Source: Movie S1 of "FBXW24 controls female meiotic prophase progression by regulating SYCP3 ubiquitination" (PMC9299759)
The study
The authors made mice lacking FBXW24, a protein found mainly in ovaries and oocytes that they suspected to be an E3 ubiquitin ligase (an enzyme that tags other proteins with ubiquitin). They deleted five bases in the third exon of Fbxw24 with Cas9, and compared female germ cells and oocytes with those of wild-type mice.

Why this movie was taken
To follow living oocytes during meiotic maturation. Each row is one oocyte. Left column: transmitted light. Middle: H2B, red, marking chromosomes. Right: alpha-tubulin, green, marking microtubules. The rows carry no labels in the frames seen; the top is probably wild type and the bottom probably Fbxw24 knockout, but this is inferred. How the fluorescent markers were introduced, the frame interval, the total time and the scale are not given in the text available.

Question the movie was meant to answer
How do the chromosomes, the microtubules and the whole cell behave over time in an oocyte with FBXW24 and in one without it?

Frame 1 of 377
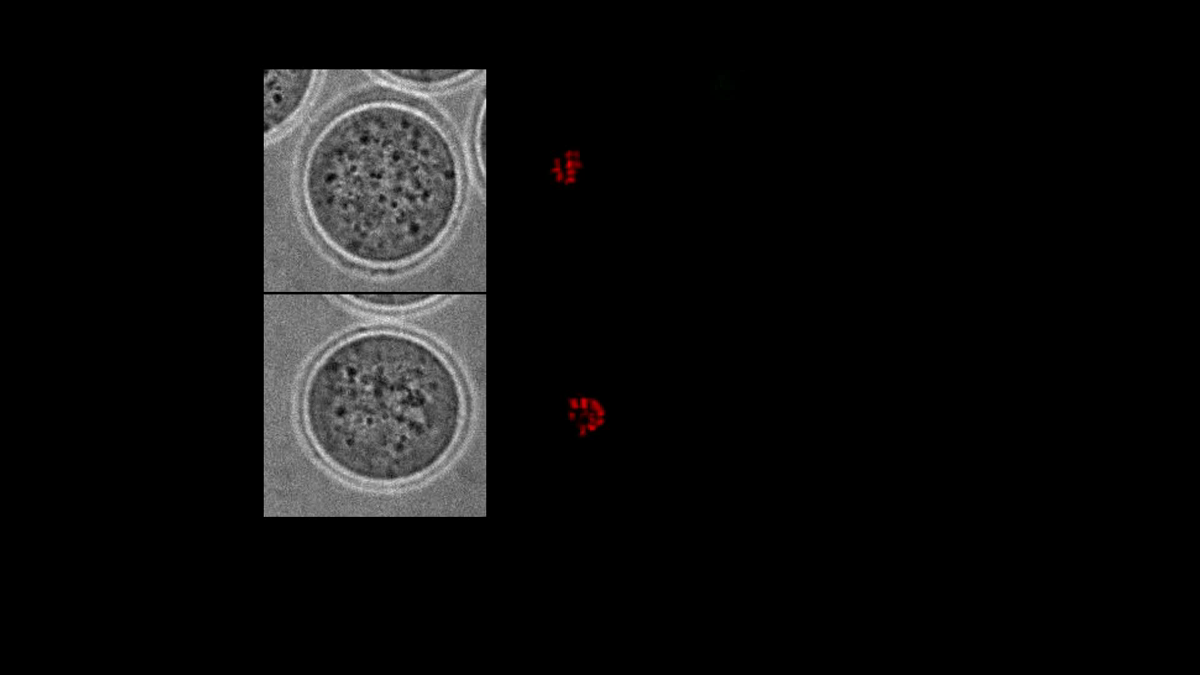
These are two fully grown mouse oocytes, each enclosed in its zona pellucida, a glycoprotein coat, and both appear to have resumed meiosis I. No germinal vesicle (the large oocyte nucleus) is evident in the granular cytoplasm, and H2B marks condensed, separate bodies, probably bivalents, the paired homologous chromosomes. In the upper oocyte they form a loose, off-centre cluster; in the lower one they lie in an arc around a darker middle. Neither cell shows a polar body, so both are probably in early prometaphase I, shortly after nuclear envelope breakdown.

In normal mouse oocytes, acentriolar microtubule-organizing centres build a bipolar spindle that aligns the bivalents. Actin then helps move it to the cortex, and once the spindle checkpoint is satisfied, APC/C-driven destruction of securin and cyclin B1 lets homologues separate and a small polar body form. The oocyte then arrests at metaphase II.

The experiment asks whether losing FBXW24, a suspected ubiquitin ligase component, disturbs this sequence; the lower oocyte is probably the knockout. Alpha-tubulin is almost undetectable in both, which could mean few assembled microtubules or a weak reporter, so spindle state cannot be judged yet. The different chromosome arrangements may reflect only slightly different stages.

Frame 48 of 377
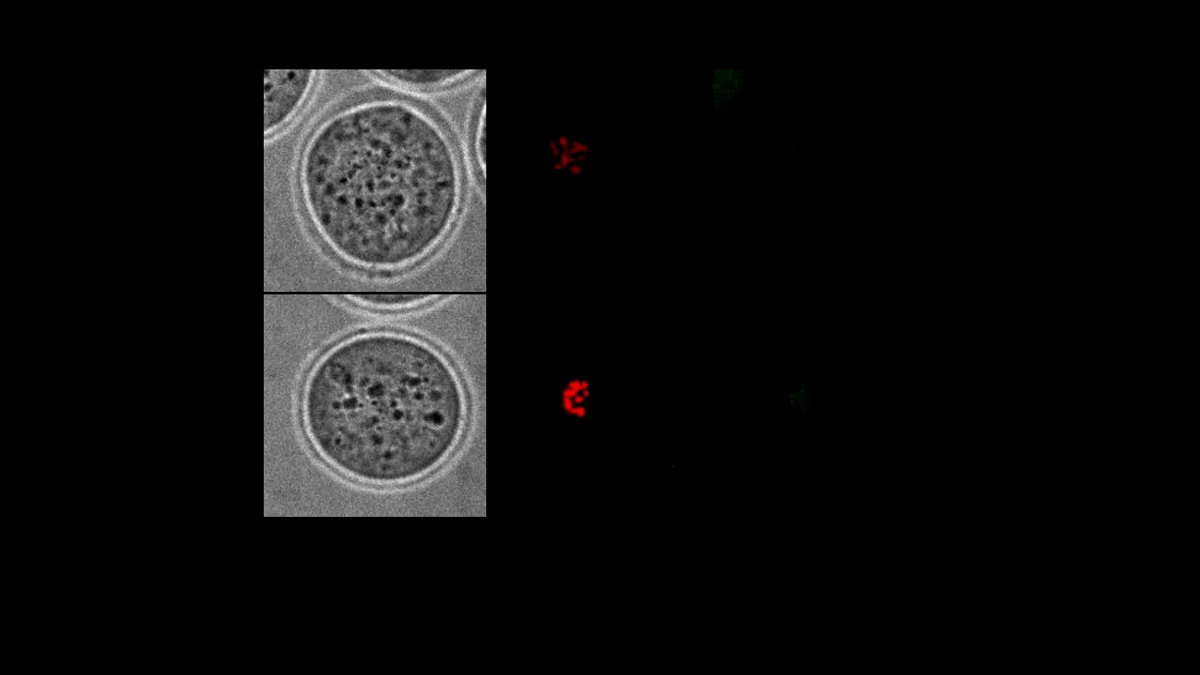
Both oocytes remain in prometaphase I, with their bivalents being rearranged but not yet aligned. In each, the chromosomes draw together and form a ring around a hollow centre. The upper oocyte's ring is clear but brief, around frames 18–22, after which its bivalents scatter. The lower's ring forms soon after, lasts to about frame 43, and has opened into an arc by the end. In normal mouse oocytes, bivalents move along the surface of a ball of microtubules to the rim of the future spindle equator, forming such a "prometaphase belt" before biorienting (PMC12457643). Both cells probably pass through it.

Supporting this, faint alpha-tubulin now appears where the lower oocyte's chromosomes lie, perhaps an early spindle. The upper oocyte shows none. A neighbour's diffuse cytoplasmic tubulin signal brightens several-fold over the interval, so the reporter protein is probably still accumulating, and the upper oocyte's spindle may simply be too poorly labelled to see. H2B fades in the upper cell and brightens in the lower, which could reflect focus or reporter level rather than chromatin change. Neither cell has divided, and no knockout defect is evident yet.

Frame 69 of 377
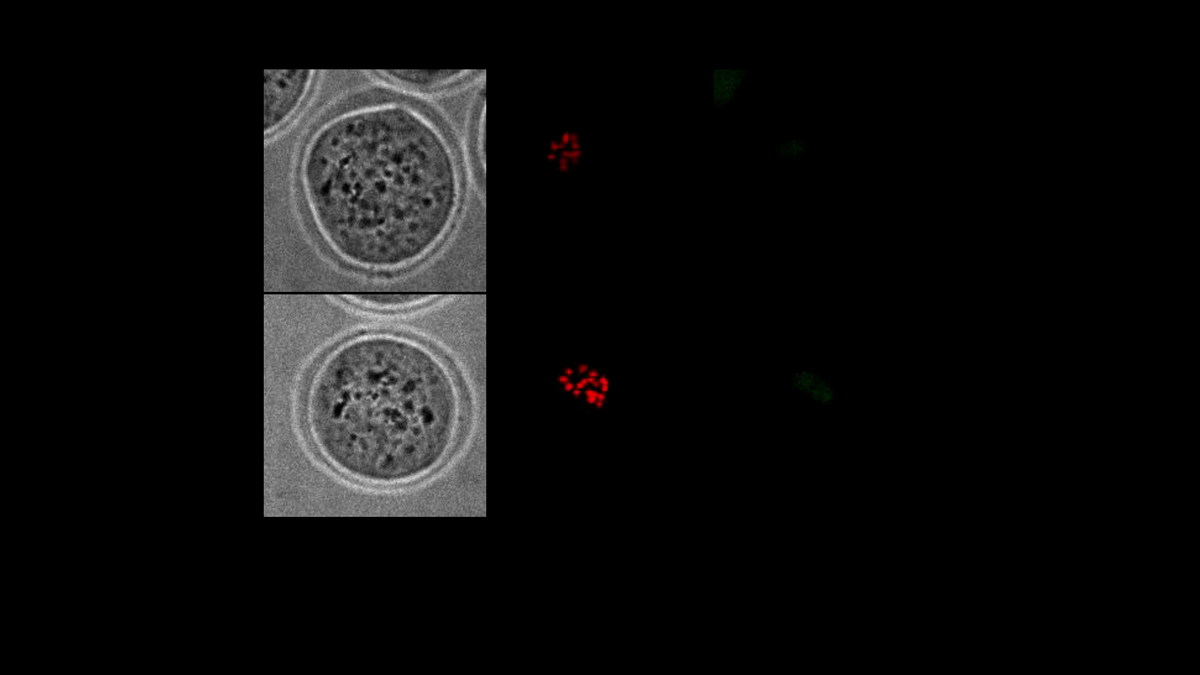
The lower oocyte is enlarging its microtubule array and probably beginning to make it bipolar. Its alpha-tubulin patch grows and stretches from compact to oblong, while the bivalents leave the crowded arc and disperse along the same axis as separate bodies. In normal mouse oocytes, kinesin-5 and other motors sort microtubules and push organizing centres apart, extending the ball into a spindle while bivalents make unstable attachments. That would explain the spreading, although a tilting belt could contribute. No distinct poles or metaphase plate are visible, so this still looks like prometaphase I.

The upper oocyte now shows faint tubulin near its bivalents late in the interval, so it is assembling microtubules, or they have come into focus. Its chromosomes shift but stay scattered. Its surface has become flattened and angular on the side nearest the chromosomes, perhaps through changed cortical tension or contact with the zona; this is not polar-body formation. The tubulin difference could reflect timing or reporter level, so it does not yet establish an FBXW24 effect.

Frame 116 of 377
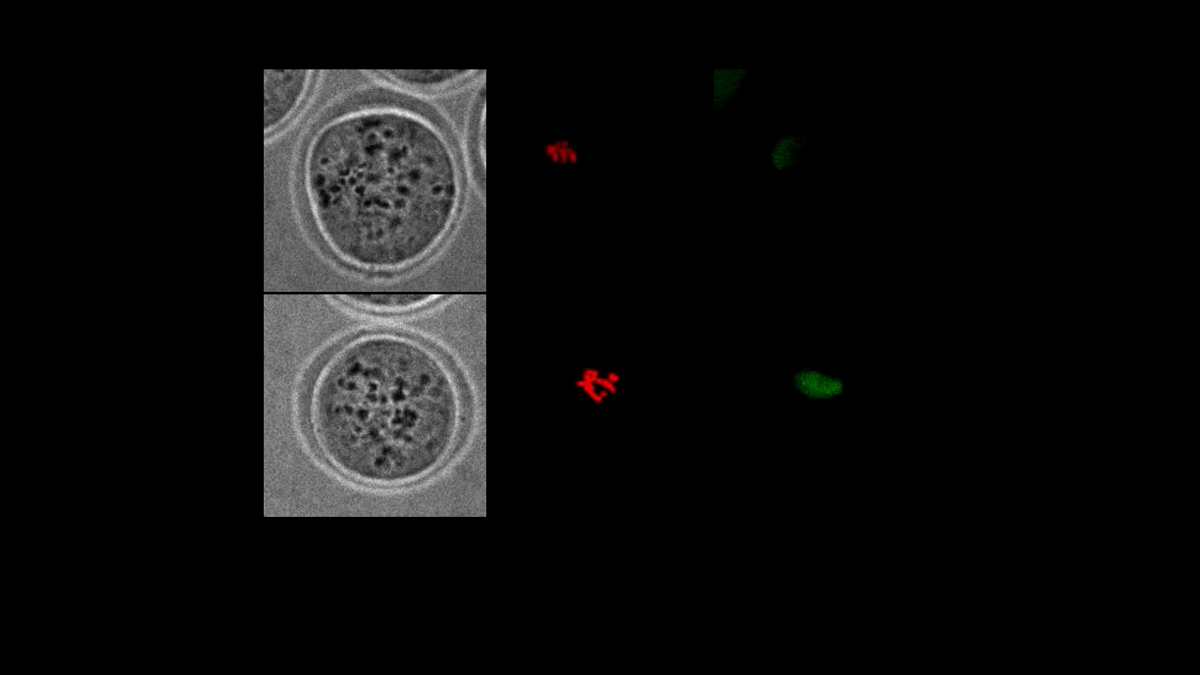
Both oocytes are moving through late prometaphase I, but their chromosomes and microtubules progress differently. The upper oocyte is probably biorienting its bivalents: the scattered bodies draw together and become parallel bars side by side, while alpha-tubulin strengthens into a short array around them. In normal mouse oocytes, the elongating spindle stretches each bivalent toward opposite poles, which would explain the bars. The row changes orientation late in the interval, so the spindle may be turning. The sharp corner of the cell's surface smooths, but its flank by the spindle stays flattened.

The lower oocyte builds the stronger array, now an elongated, probably bipolar barrel. It first brings chromosomes and microtubules from about halfway out to close to the cell centre (near frame 95), then starts to carry them outward again. Its bivalents stay strung along the barrel, then gather into a tighter, irregular cluster without a clear plate, and some still lie toward one end. Attachments are probably still being made and corrected. Weak alignment could reflect FBXW24 loss, but viewing angle or ordinary timing could also explain it. Part of the brightening in both is probably accumulating reporter, because the neighbour's diffuse tubulin rises too. Neither oocyte has entered anaphase.

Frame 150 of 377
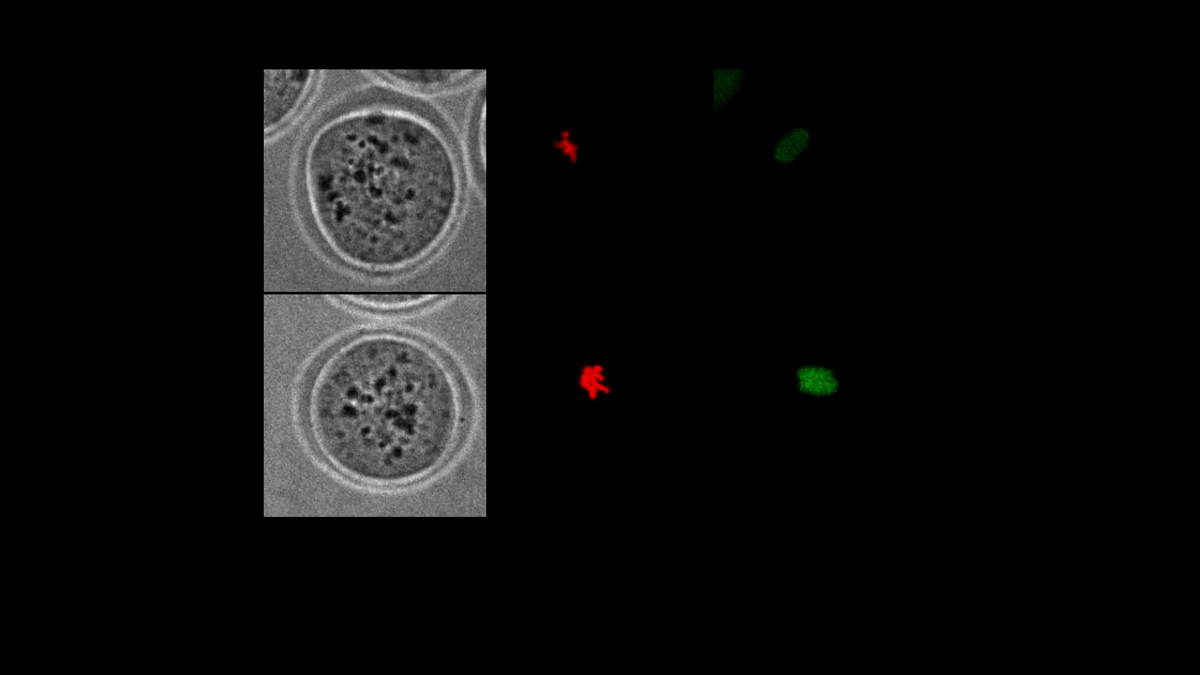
Both oocytes are gathering their bivalents around the middle of the spindle, so they are probably between late prometaphase and an imperfect metaphase I. In the lower oocyte, an outlier that lay toward one end joins the main cluster. Another small body then stands apart toward the same pole, and by the end it seems linked to the cluster as a projecting arm, so it has probably not congressed. In normal mouse oocytes, congression combines motor-driven transport with Aurora kinase-dependent correction of faulty attachments. The cluster sits centrally in a slightly shorter, broader barrel. The spindle may really be compacting, or it may be tilting, and it lies farther from the cell centre, about half a radius out.

The upper oocyte's alpha-tubulin becomes a better-defined oblong, nearly parallel to the overlying cortex, and its bivalents reorient into an uneven band across its long axis, as in a forming plate. Their repeated rearrangement suggests that attachments are still unstable or the spindle is turning. This spindle stays near the cortex without clearly migrating. Neither cell has separated homologues. The lower cell's improving alignment weakens the case for a congression defect from FBXW24 loss.

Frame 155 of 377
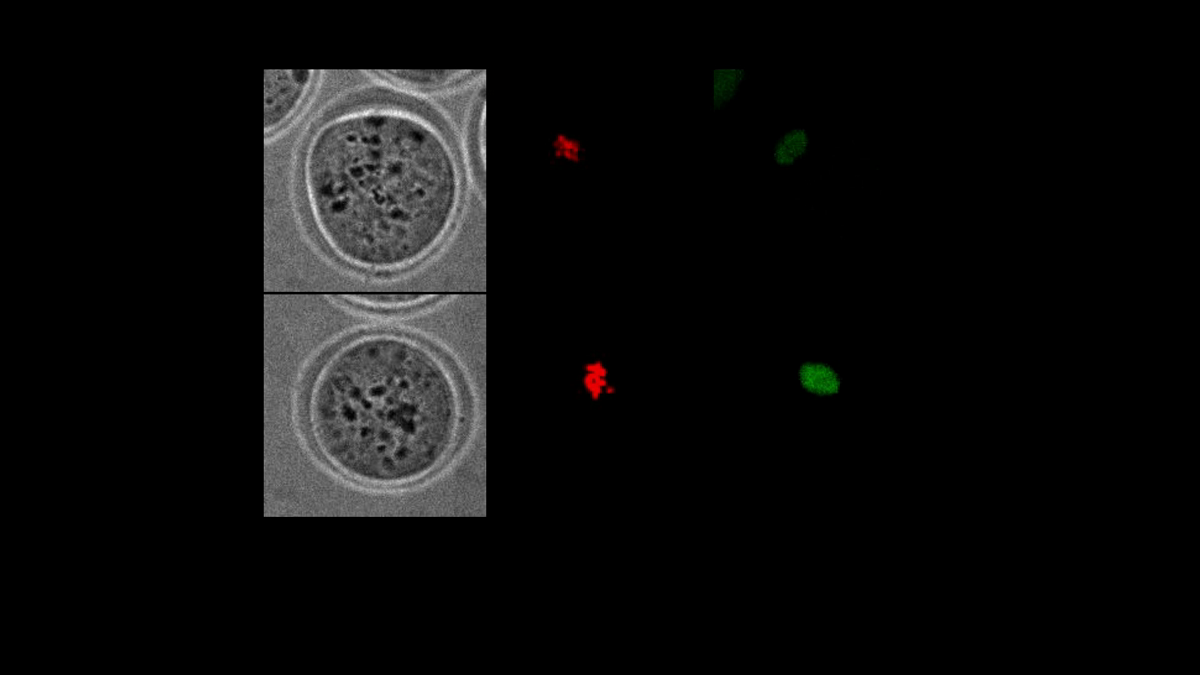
Both oocytes are still adjusting bivalent attachments within assembled spindles, and neither has entered anaphase. This is a single step between successive images, so only small changes are expected. In the lower oocyte, most bivalents form an uneven band across the spindle's middle, but a small H2B body sits apart, near one pole, where a chromosome arm projected before. It is probably a bivalent that is still poorly attached, though part of it could lie out of focus. Its alpha-tubulin array keeps nearly the same length and width, so the stray body is not explained by a change in spindle form.

In the upper oocyte, the band gives way to a broader, speckled cluster, still central in an oblong spindle of similar size. Its bivalents have probably shifted or the spindle has tilted slightly out of view, because its direction within the image hardly changes. Organelle clusters rearrange in both cells, so the cytoplasm remains active. Incomplete alignment in both gives no clear FBXW24 effect.

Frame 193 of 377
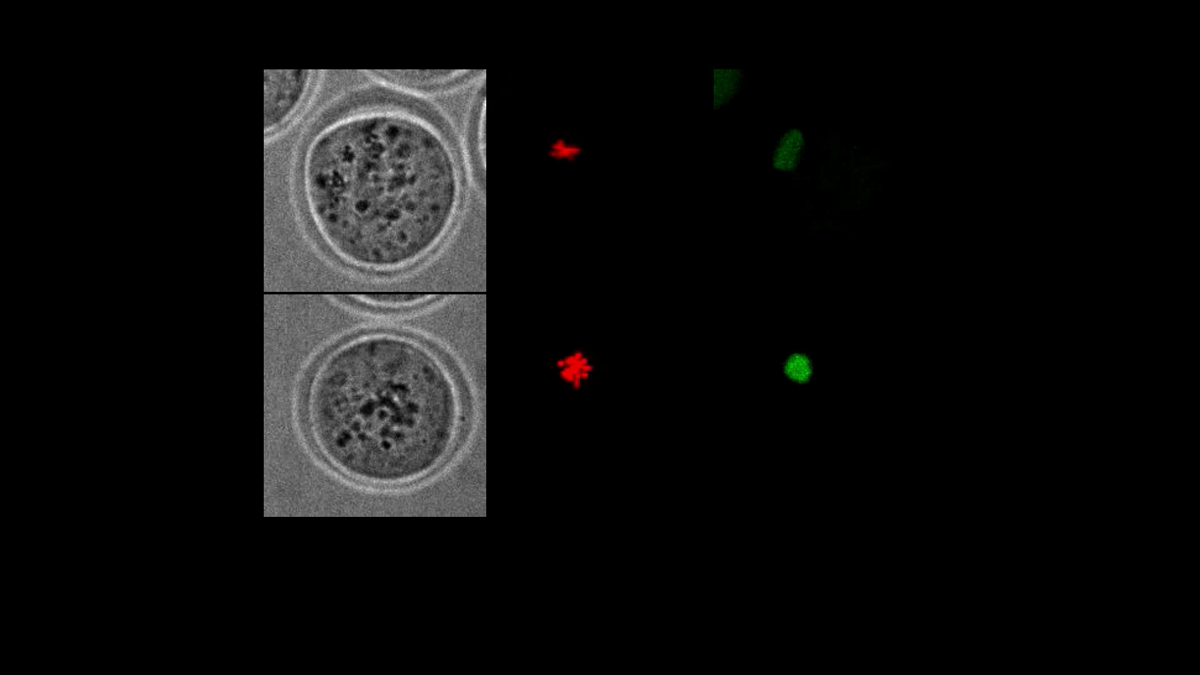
Both oocytes are improving bivalent alignment and are probably near metaphase I. The upper oocyte's spindle swings by about 45° early in the interval, from nearly parallel to the overlying cortex to a slanted position, holds there, and starts back at the end. Its bivalents shuffle through irregular clusters, then gather into a narrow band across the middle of the spindle, as expected of a forming metaphase plate. The spindle stays near the cortex, so it turns without travelling.

In the lower oocyte, the stray bivalent near one pole merges with the main group midway, probably after correction of its attachment. The bivalents then fan out as a rosette while the alpha-tubulin outline becomes round. Such paired changes suggest that the spindle has tilted and is now seen nearly end-on, so the rosette is likely a plate viewed face-on rather than renewed scattering.

The lower oocyte is also moving its spindle and bivalents to the nearer cortex: they travel from about half to three quarters of the cell radius from the centre. In normal mouse oocytes, actin drives such migration, placing division off-centre (PMC6959240); actin is not labelled here. An end-on view hides bivalents displaced along the spindle axis, so alignment in the two cells cannot be compared closely. Neither has entered anaphase.

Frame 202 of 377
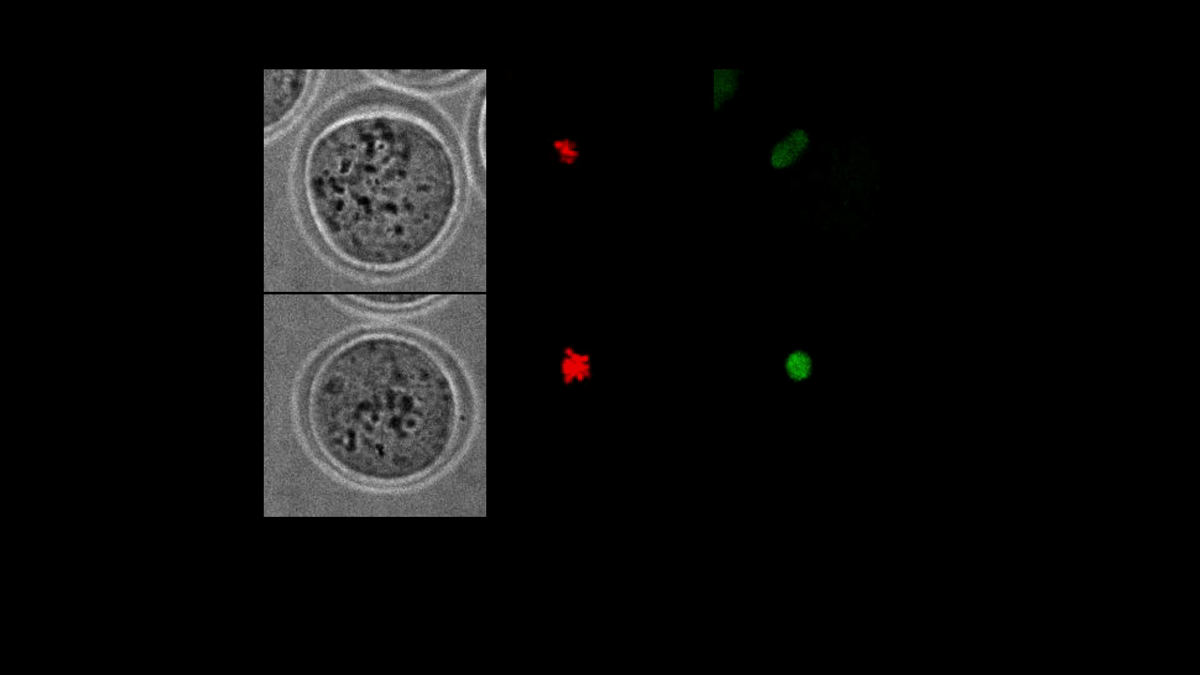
The upper oocyte is turning its spindle, and its bivalents largely turn with it. The alpha-tubulin oblong swings by about 20° until it lies nearly parallel to the overlying cortex again, while the H2B band turns the same way, becoming a short, uneven band still roughly across the spindle's middle. This suggests that most bivalents are held by fibres from both poles, though small attachment adjustments probably continue. The spindle stays near the cortex, so it is rotating rather than migrating. Dark organelle clusters lie mostly in that half of the cell, leaving the opposite side clearer. In mouse oocytes, mitochondria form a layer around the meiosis I spindle (PMC6959240), but the organelles are not labelled here.

The lower oocyte keeps a rounded tubulin profile and a slightly denser rosette, consistent with a plate still viewed nearly end-on. It also holds its spindle near the cortex after moving it there. Neither cell shows anaphase or a clear FBXW24 effect.

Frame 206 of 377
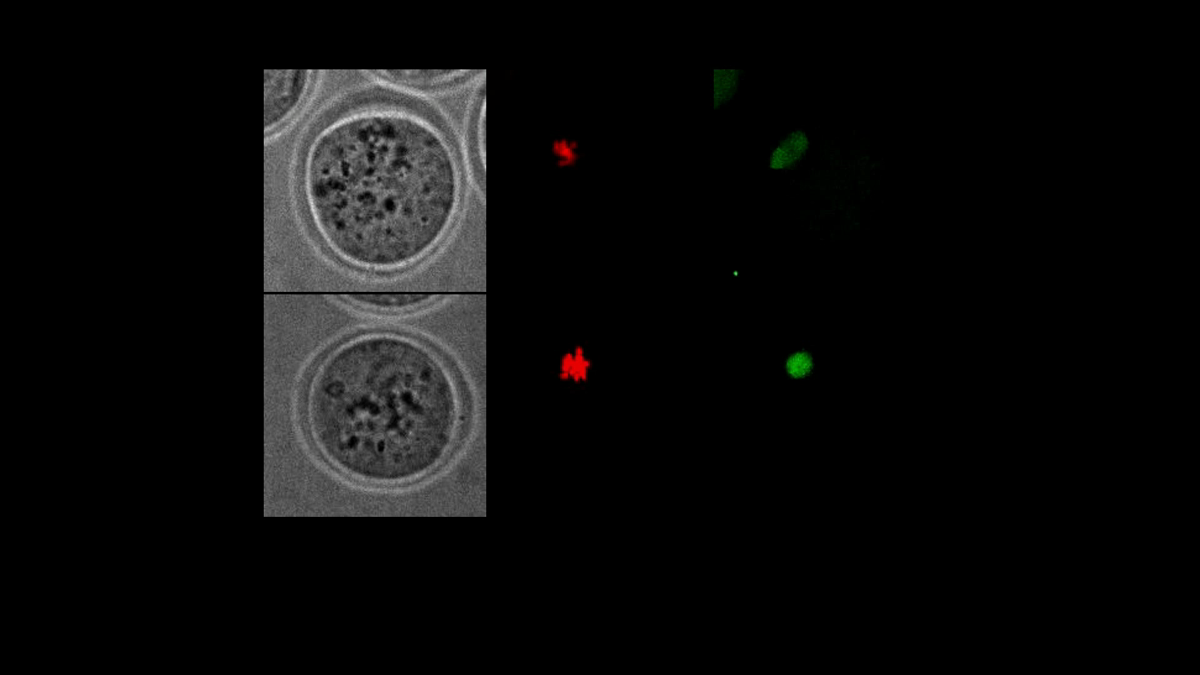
Both oocytes hold assembled spindles with little net change over this single step between images, so they are probably still in metaphase I or completing alignment. In the upper cell, the spindle has stopped turning and stays nearly parallel to the overlying cortex, while its bivalents loosen from a short band into a slightly more uneven cluster near the spindle's middle. In the lower cell, the bivalents again change which arms project from the rosette, but the alpha-tubulin outline stays round, consistent with an end-on view. These small movements fit chromosomes oscillating under opposing kinetochore pulls, though slight tilting could contribute.

The cytoplasm is more mobile: the lower oocyte's dark organelle clusters merge and reshape near the cell centre, beside rather than over the spindle, perhaps because its dense microtubules exclude them. The upper oocyte's clusters change shape too, but about three quarters of their area stays in the spindle's half of the cell, so whatever gathers or holds them there is still acting. Neither oocyte separates homologues, so no FBXW24 effect on anaphase timing can be judged yet.

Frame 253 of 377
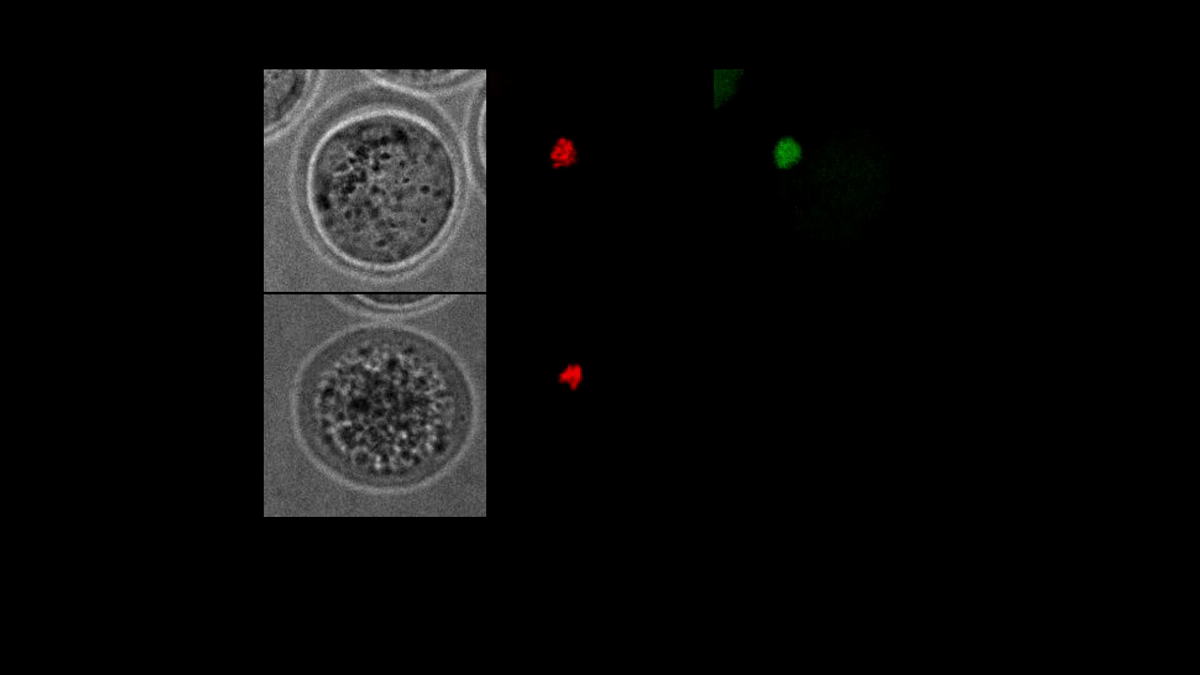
The lower oocyte has died before dividing, failing gradually and then lysing within one image step (frames 232 to 236). Beforehand, its bivalents spread into a looser row and its alpha-tubulin array became smaller and pointed and lost about three quarters of its signal. The cell also swelled by about 7% in radius, nearly closing the space beneath the zona. Spindle loss and swelling before rupture suggest failing ion balance or energy supply, with calcium entry a possible cause; none of these is labelled. Then the sharp cell margin was lost, the cytoplasm became coarse, and the last tubulin vanished, probably as free subunits escaped. H2B stays bound to chromatin, so the bivalents persist as a shrunken, nearly motionless clump; this is collapse, not anaphase. FBXW24 loss could have contributed, but light damage or injection or culture stress could equally kill one cell, and its anaphase timing can no longer be judged.

The upper oocyte remains intact and undivided. Its spindle changes from oblong to round as its bivalents open into a speckled rosette, probably because it has tilted end-on. Dark organelles stay concentrated in the spindle's half of the cell.

